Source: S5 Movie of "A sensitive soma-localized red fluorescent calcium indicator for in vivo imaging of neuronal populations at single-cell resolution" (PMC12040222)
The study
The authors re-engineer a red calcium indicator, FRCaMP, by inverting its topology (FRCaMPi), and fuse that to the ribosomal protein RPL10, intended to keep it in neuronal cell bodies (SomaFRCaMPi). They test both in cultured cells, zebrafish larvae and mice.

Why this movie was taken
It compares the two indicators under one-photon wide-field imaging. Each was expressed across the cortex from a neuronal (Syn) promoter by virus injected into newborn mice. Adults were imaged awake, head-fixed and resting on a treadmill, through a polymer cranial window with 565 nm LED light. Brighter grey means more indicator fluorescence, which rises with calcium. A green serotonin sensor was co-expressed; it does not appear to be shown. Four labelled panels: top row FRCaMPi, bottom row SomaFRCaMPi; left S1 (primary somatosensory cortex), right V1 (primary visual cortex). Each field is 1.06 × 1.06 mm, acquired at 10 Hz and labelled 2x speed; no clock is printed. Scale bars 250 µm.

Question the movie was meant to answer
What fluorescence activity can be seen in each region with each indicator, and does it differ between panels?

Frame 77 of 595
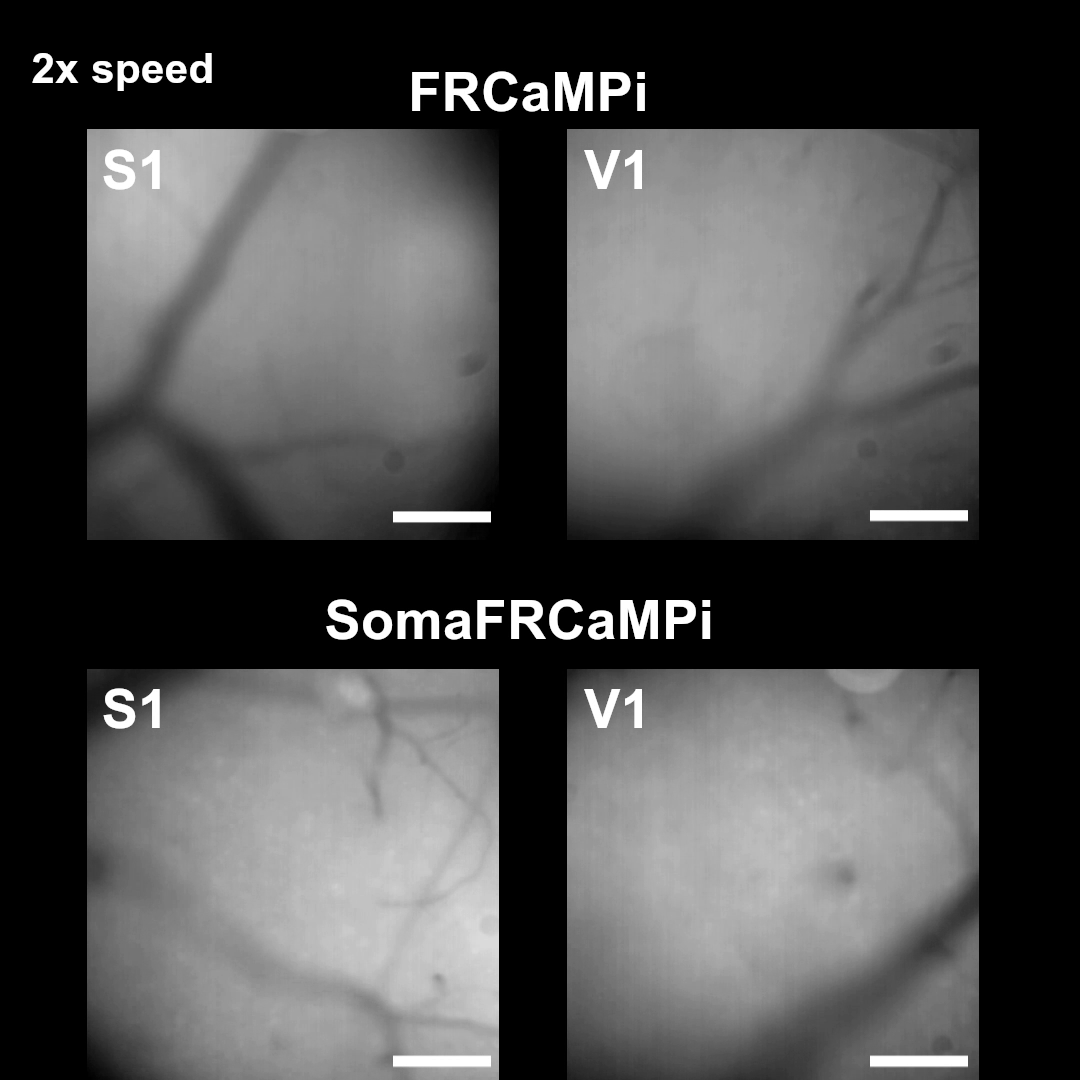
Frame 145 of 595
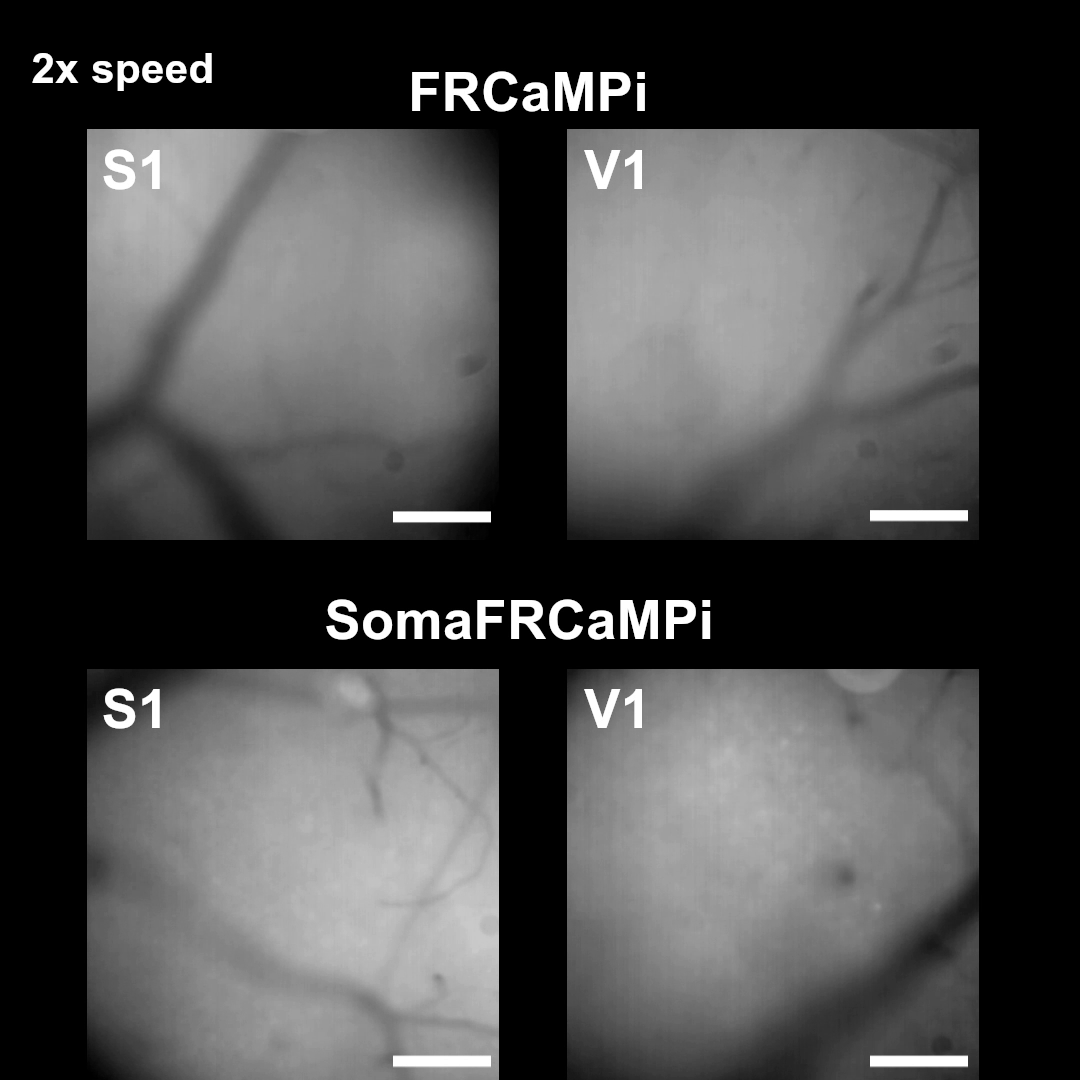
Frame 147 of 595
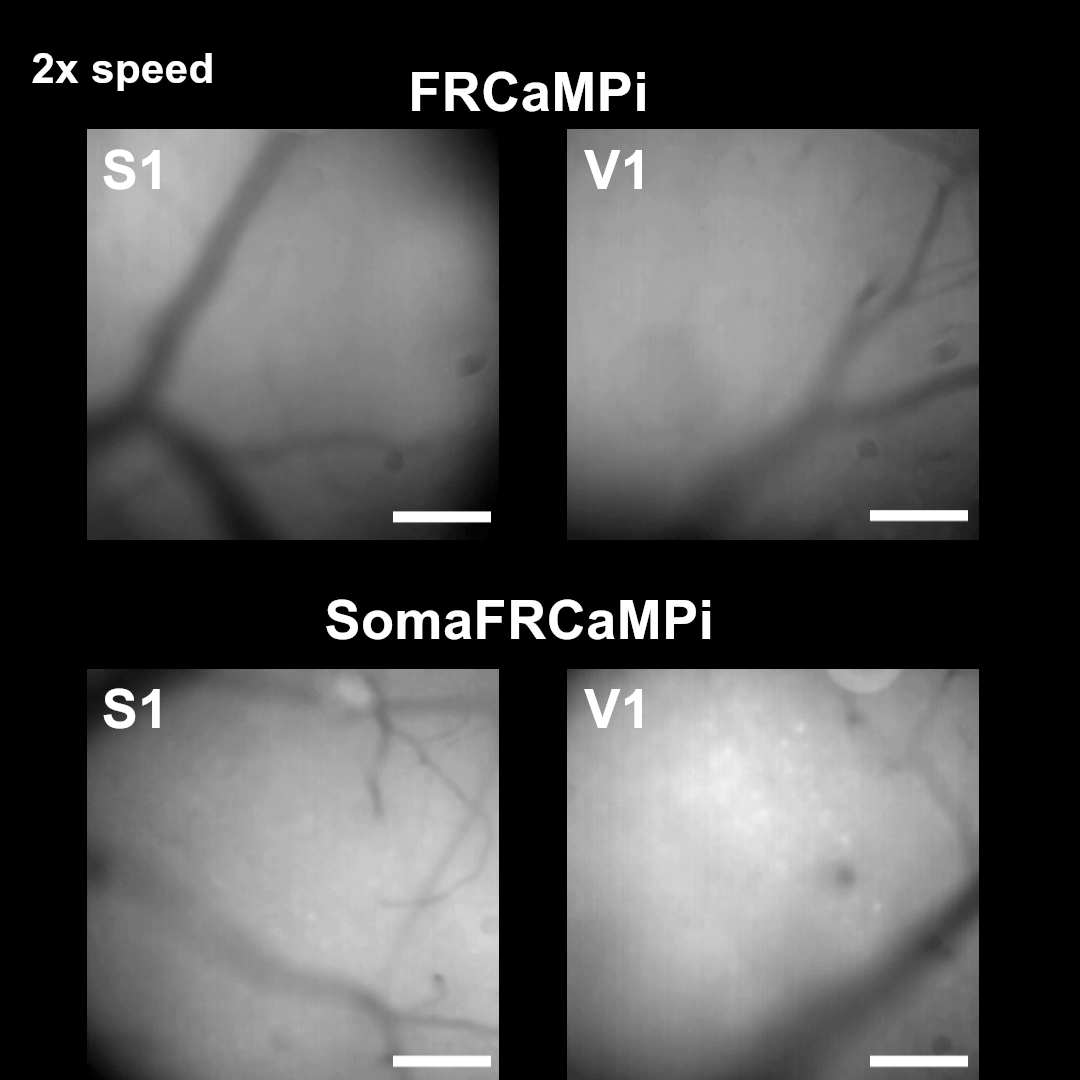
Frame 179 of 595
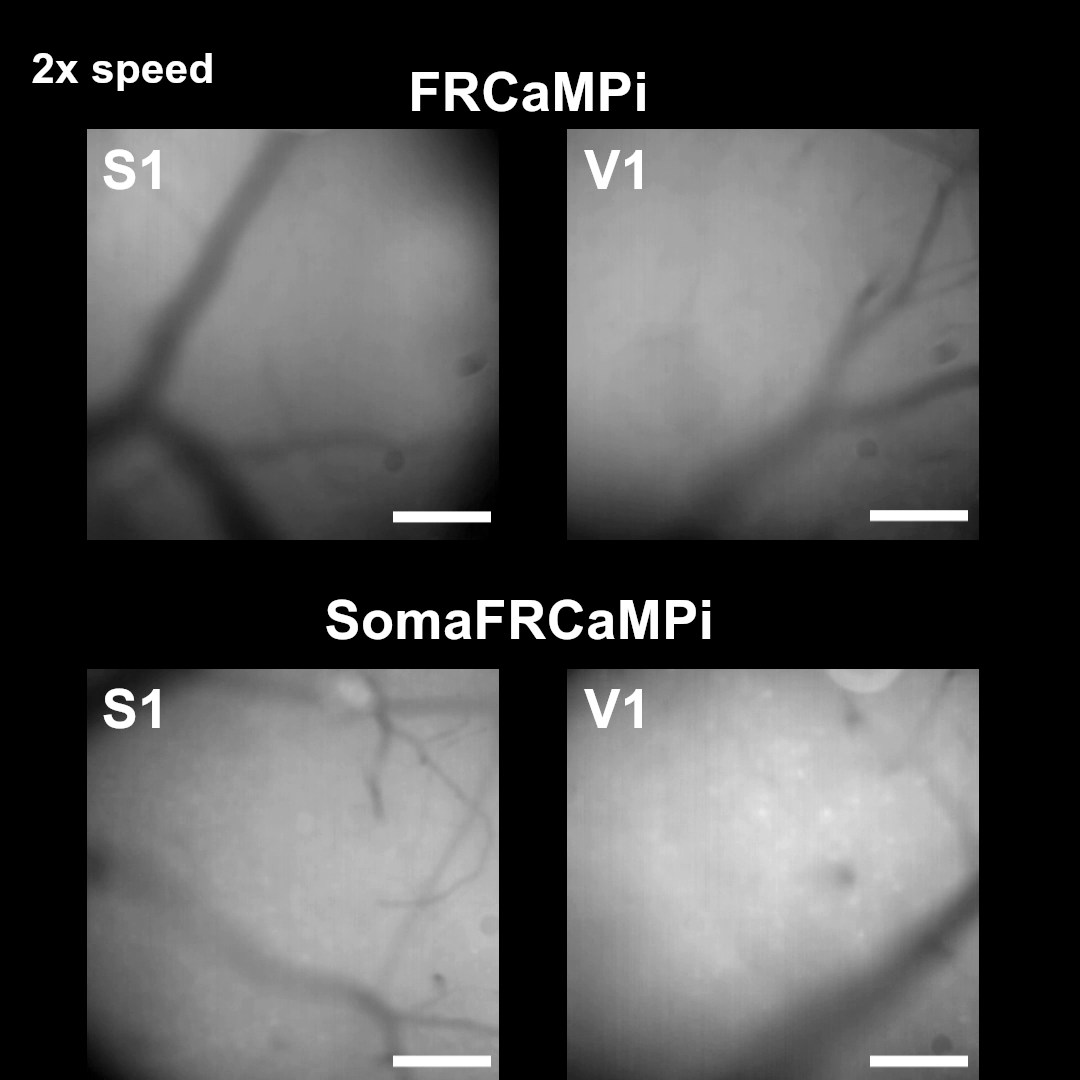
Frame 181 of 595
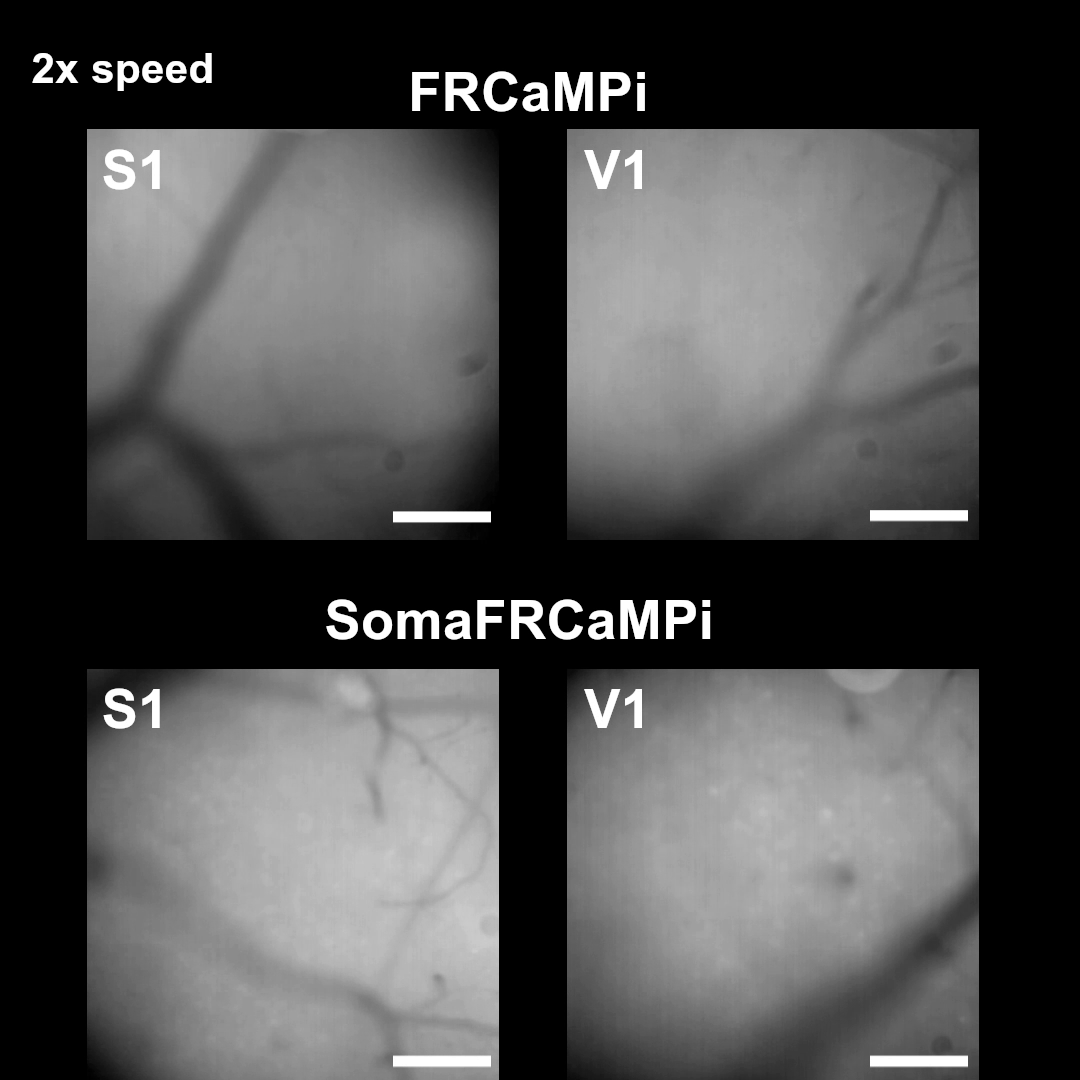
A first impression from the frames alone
The soma-targeted indicator shows the largest diffuse swings, opposite to the simplest expectation. Seen: the SomaFRCaMPi V1 glow swings from dim (145, 257, 476) to near or full display saturation (153, 227, 527), while FRCaMPi fields usually vary by about 10%, with one V1 rise of about 30%. Established: removing indicator from neuropil should reduce the pooled neuropil signal. Inference: the glow may come mostly from many out-of-focus somata firing together, from incomplete tethering, from stronger synchrony in this animal, or from a higher fixed background in the FRCaMPi fields. Each panel may be contrast-scaled with its own offset, so percentages between panels are not directly comparable.

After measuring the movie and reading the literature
Large glow swings come from one visual-cortex field
In this mouse-cortex movie one of the two fields carrying the cell-body-restricted calcium sensor brightens and dims as a whole much more than the others, but the second such field does not, so the difference belongs to one recording, partly exaggerated by display contrast, and is not shown to be a property of the sensor.

What cannot be tested comes first. The movie holds no raw camera counts, so true dF/F cannot be computed, and one-photon images cannot separate blurred cell bodies from residual neuropil.

The observation holds. SomaFRCaMPi V1 swings in display brightness from 86 to 205, coefficient of variation 0.163, against about 0.06 in both FRCaMPi fields. It holds in both halves of the recording and without saturated frames. But only 1 of 2 SomaFRCaMPi fields does this: the S1 field varies by 0.052, no more than FRCaMPi. The swing therefore belongs to one recording, not to the indicator.

How much is display? Two offset estimates, from pixel regression and from dark features, reduce the V1 variation to roughly 0.05-0.085 and FRCaMPi V1 to about 0.02-0.035. About half or more of the visible percentage is offset. An excess remains in central estimates, of uncertain size.

Is it biology? Lateral motion is at most 0.25 px. Lamp flicker should enlarge the excess of a bright disc at the field edge; instead it falls slightly (slope -0.042, expected +0.14 or more). This is one feature, but step maps also change shape. Three measurements weaken a simple story of synchronous cell bodies. Spots follow the glow in absolute contrast (r 0.74) but not after dividing by local brightness (0.14, within the shuffled limit). In-focus spots barely co-vary (r 0.05). Some falls are steep and allowed only because the display zero lies far below black. Activity from cells outside focus is thus inference.

Random-point correlations here exceed the authors' pooled SomaFRCaMPi V1 bar (0.919 against about 0.825 at 400-800 um), while the other three panels match theirs. The field looks atypical, though bigger swings raise correlation by themselves. Mice had isoflurane before head-fixation; any link is untested.

Does it oppose expectation? Losing neuropil sensor lowers baseline as well as signal, so a larger percentage is no contradiction (inference); the paper reports a dimmer baseline and doubled cell responses in V1. Under two-photon imaging the expected direction appears: 0.042 for SomaFRCaMPi, 0.080 for FRCaMPi. In zebrafish they are similar. So 0 of 2 other comparison movies repeats the effect clearly.

The authors already blame scattered, out-of-focus light for high one-photon correlation. The nearest other paper opened found weak wide-field signal from ribosome-tagged GCaMP8. What remains is a caution about one field, not a finding about the sensor.

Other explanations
1) Display scaling and offset alone, about 15%: offsets differ and explain roughly half or more of the percentage; the central estimates leave S_V1 largest. 2) Illumination or exposure instability, about 8%: disfavoured by the disc (one feature only) and changing step maps; steep falls, the loss of spot tracking after normalisation, and step maps that correlate with the mean image (r 0.56-0.93) keep it open. 3) Incomplete tethering or residual neuropil, about 12%: histology in S11B shows mainly somatic label with specks and S4 shows quiet background, but these are other preparations; weak co-variation of in-focus somata leaves this open. 4) Motion or focus, about 5%: lateral shifts at most 0.25 px, correlation with brightness -0.17; axial motion not measurable. 5) Blood absorption, about 2%: too slow for 0.1-0.3 s changes (established knowledge). Remaining few per cent unassigned. Isoflurane before head-fixation might cause synchrony; untested.

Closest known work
Nearest opened paper: PMC9899252: ribosome-tagged GCaMP8 gave very weak wide-field signals, ascribed to missing neuropil. Same tagging idea; differs in sensor and camera, and concerns signal strength rather than percentage swing. PMC7647397 (opened): simulation showing that scattered light from deep sources spreads over millimetres and somatic layers can supply much of the signal (upper bound); no soma-targeted sensor in the passages read. PMC12040222 (source, opened): blames out-of-focus light for high one-photon correlation. PMC5519560: abstract only, not opened; coherent neuropil signals in V1. The ribo-GCaMP and SomaGCaMP papers (source refs 22, 23) were not found and not read. Left as new: only that one SomaFRCaMPi field in a published movie shows large diffuse swings that the paper does not plot.

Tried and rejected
Repeated frames (regular in all panels). Different playback speed between Soma panels: rejected, spot events fall to half in about 3.5-4 source frames in both. Spot tracking as proof of neuronal glow: withdrawn after the normalised control. Fine-texture scaling as an offset gauge: inconsistent between bright and dark features. Conversion to absolute counts from the paper's baselines: dropped because it depends on the offset. FRCaMPi spots: 0 in S1, and 4 in V1 that resemble background (r 0.92 with glow). S2 false-colour numbers not used. Two scripts failed and were rerun.

